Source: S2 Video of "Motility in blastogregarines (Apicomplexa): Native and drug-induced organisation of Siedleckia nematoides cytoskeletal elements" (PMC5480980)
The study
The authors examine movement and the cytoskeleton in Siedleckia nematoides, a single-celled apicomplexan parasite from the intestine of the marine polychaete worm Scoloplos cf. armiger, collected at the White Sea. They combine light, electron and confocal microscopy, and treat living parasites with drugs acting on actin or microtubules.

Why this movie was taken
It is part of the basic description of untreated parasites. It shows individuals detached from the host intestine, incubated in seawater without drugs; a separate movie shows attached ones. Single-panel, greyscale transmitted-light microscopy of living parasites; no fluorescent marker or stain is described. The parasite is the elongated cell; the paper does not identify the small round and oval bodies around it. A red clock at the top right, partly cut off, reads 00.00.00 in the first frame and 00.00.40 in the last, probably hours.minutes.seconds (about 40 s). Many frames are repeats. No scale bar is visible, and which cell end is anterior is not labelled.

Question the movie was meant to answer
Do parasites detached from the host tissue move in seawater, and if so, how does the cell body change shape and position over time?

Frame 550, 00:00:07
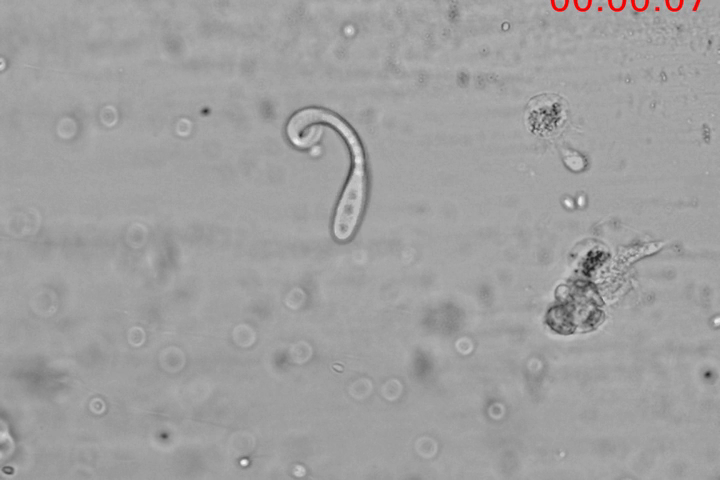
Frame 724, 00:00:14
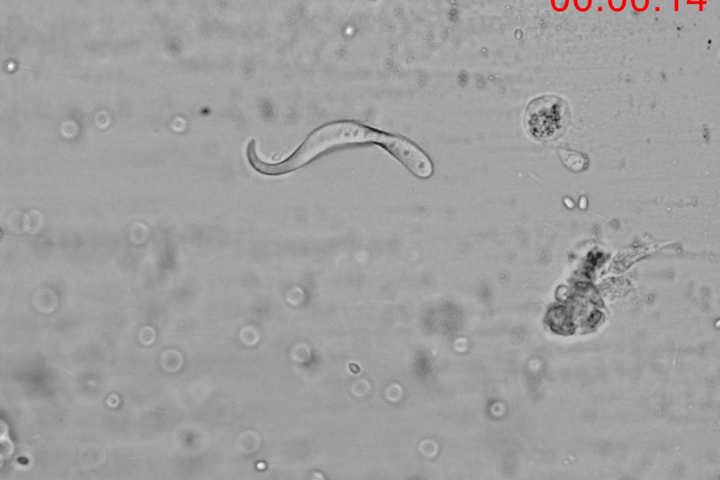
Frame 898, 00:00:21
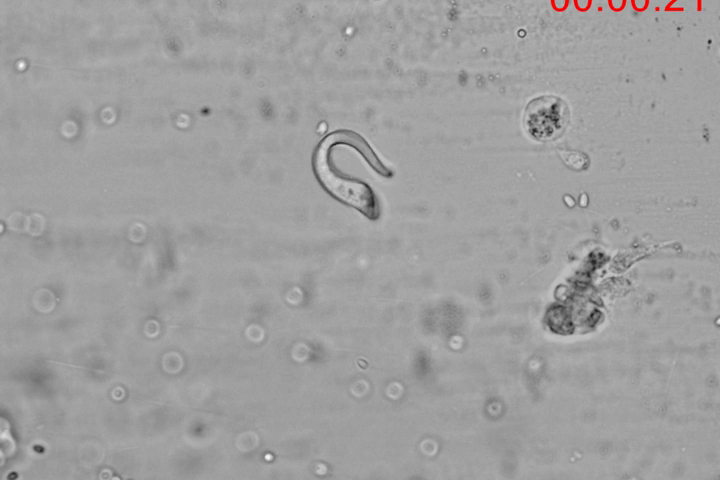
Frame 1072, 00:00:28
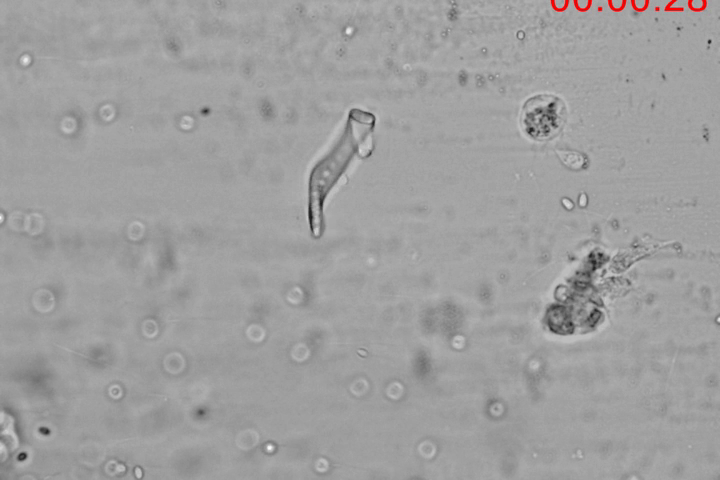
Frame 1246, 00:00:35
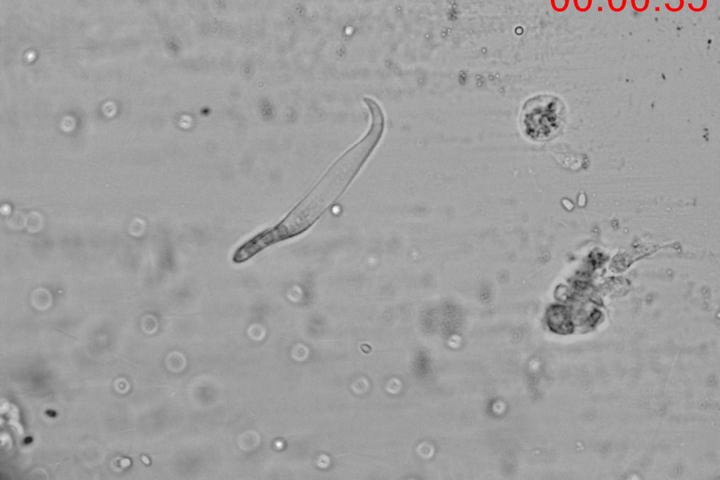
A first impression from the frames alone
Curvature reversals may be a one-sided bend rotating around the cell axis, not force switching from one side to the other. Seen: reversals often pass through S shapes (437, 724, 913, 1390), and the tip often folds across the flat face of the body or appears end-on (874, 913, 1310). In failed reversals the hooked tip crosses the body and rejoins the old curve (around 635-675 and 1310-1350). Inference: a helical or gyrating cell projects as an S and seems to change sign as it turns, without any switch of the active side, and a failed reversal would then be an ordinary part of a circling tip path. Such a chiral stroke would need a different motor arrangement (a rotating activation or shear between helically wound cortical elements) from planar bending. The single focal plane does not separate the two.

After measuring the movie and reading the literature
Flattened parasite bends both ways and in depth
A detached worm-gut parasite folds its thin end up and down out of the picture, yet in all four side-to-side reversals that could be measured, in one cell, the flattened mid-body stayed edge-on while it bent first one way and then the other, so those reversals are not a one-sided bend rolling round.

Two tests needed to settle this finding cannot be run on the movie: three-dimensional tracking of the tip, and any measure of which cortical side pulls. A third, whether the tip circles in a consistent sense, gave a mixed answer.

The pixels themselves bear the first reader out. The lone detached Siedleckia makes S shapes, and its tapered apical end folds end-on or across the body many times. In the failed reversal at 622-676 the hook goes left and dark, right, bright across the face, then left again.

The reader missed that the body is flattened, which allows a test in one focal plane. The mid-body is about 26 px wide face-on and 11 px edge-on; Fig 2D shows the oblong section. If a one-sided bend reversed by rolling half a turn, the broad face would have to appear as the curve passed through zero. In four of four reversals where the mid-body could be followed (472-514, 520-544, 853-880, 907-922) it stayed at 17 px or less, and in the third it was narrow, 12 px, when straight. The same measurement does detect a turn: 11, 19, 23.5 px at 1150-1162. In these four reversals of one cell, then, the mid-body bent first to one side and then to the other. That the motor side switches is inferred, not seen.

The limits matter. Stations were placed by hand. Other reversals, including both failed ones the reader cited, occur with a broad or twisted body and could not be tested; at 1144-1204 the body does turn broad. The anterior section is nearly round (Fig 2C), so the tip itself may still rotate its bend. An automatic kymograph showed no width-curvature relation, though its masks were poor.

Planar beating is also insufficient. At 862-880 and 913-934 the tip folds in depth before the mid-body curls. A two-way bend travelling along a twisted body would do this, and could carry the tip round a loop, but that cause is untested. Scoring 77 shuffled, mirrored panels gave net circling of one sign, with p = 0.013, 0.26 and 0.065 for three readouts: suggestive only.

Folding in depth or twisting recurs in S1, S3 and S8 by eye; neither test was made there.

The paper already reports twisting, side-to-side bending starting proximally, flattened cells and helical microtubules, and proposes microtubule sliding. Related Selenidium bend, coil and twist. What remains new is narrow: no half-roll in four measured reversals, and a possible tip circuit.

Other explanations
1. One-sided bend rotating round the axis, no side switch (first reader). For: tip moves in depth; hook at 622-676 makes a full left-dark, right-dark, right-bright, left-bright loop; mid-body turns broad at 1144-1204; anterior section nearly round (Fig 2C). Against: 4 of 4 measured reversals show no broad phase in the mid-body. 0.2 as the main account; it remains open for the tip and for the broad-body episodes.
2. Mixture: two-way bending plus part-rolling of a loose cell. For: both kinds of reversal are seen. This overlaps with the best explanation. 0.15 as a separate account.
3. Purely planar beating. For: paper's 'bent from side to side'. Against: end-on folds and defocused tips throughout. 0.02.
4. Optical or coding artefact. Against: continuous over many frames, recurs in three movies. 0.01; but brightness as a depth cue is uncalibrated and also depends on orientation.
5. Movement too irregular to class. 0.02.

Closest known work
Nearest: PMC5480980 (opened, the source). Same movie; already gives twisting, side-to-side bending, start at the proximal region, flattened shape and helical microtubules. Left as new: the width test showing no roll in four reversals, and the unproven tip circling.
PMC5669490 (opened, passages): Selenidium cells bend, coil and roll; in one species coiling 'also involved some helical twisting' with the anterior end at the spiral centre. No side-switch test in the passages read.
PMC11500723 (opened, passages): Siedleckia leitoscoloplosis 'moves by bending and twisting'.
Abstracts only: PMC8249298 (non-planar sperm beat, twisted-ribbon swimming path); PMC6249098 (reverse bends in cilia from switching sliding to the other side); PMC8432965 (Spiroplasma handedness switching, a different mechanism).

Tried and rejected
Automatic skeleton/curvature/width kymograph: no width-curvature relation; masks widened by halos and broken by folds, and it missed edge-on narrowing visible by eye. Face-on widths at 640-646 and 1240: picker locks on granules. Width at 913-919 with the second picker catches a bead. Overlap order: both outlines show through, so above/below cannot be read. My unblinded reading of the tip's quadrant order looked consistent, but has diagonal jumps (838-868, 904-916) and is only weakly backed by; not relied on. Earlier claim that a thin ribbon cannot bend about its stiff axis: withdrawn for the tip after Fig 2C.

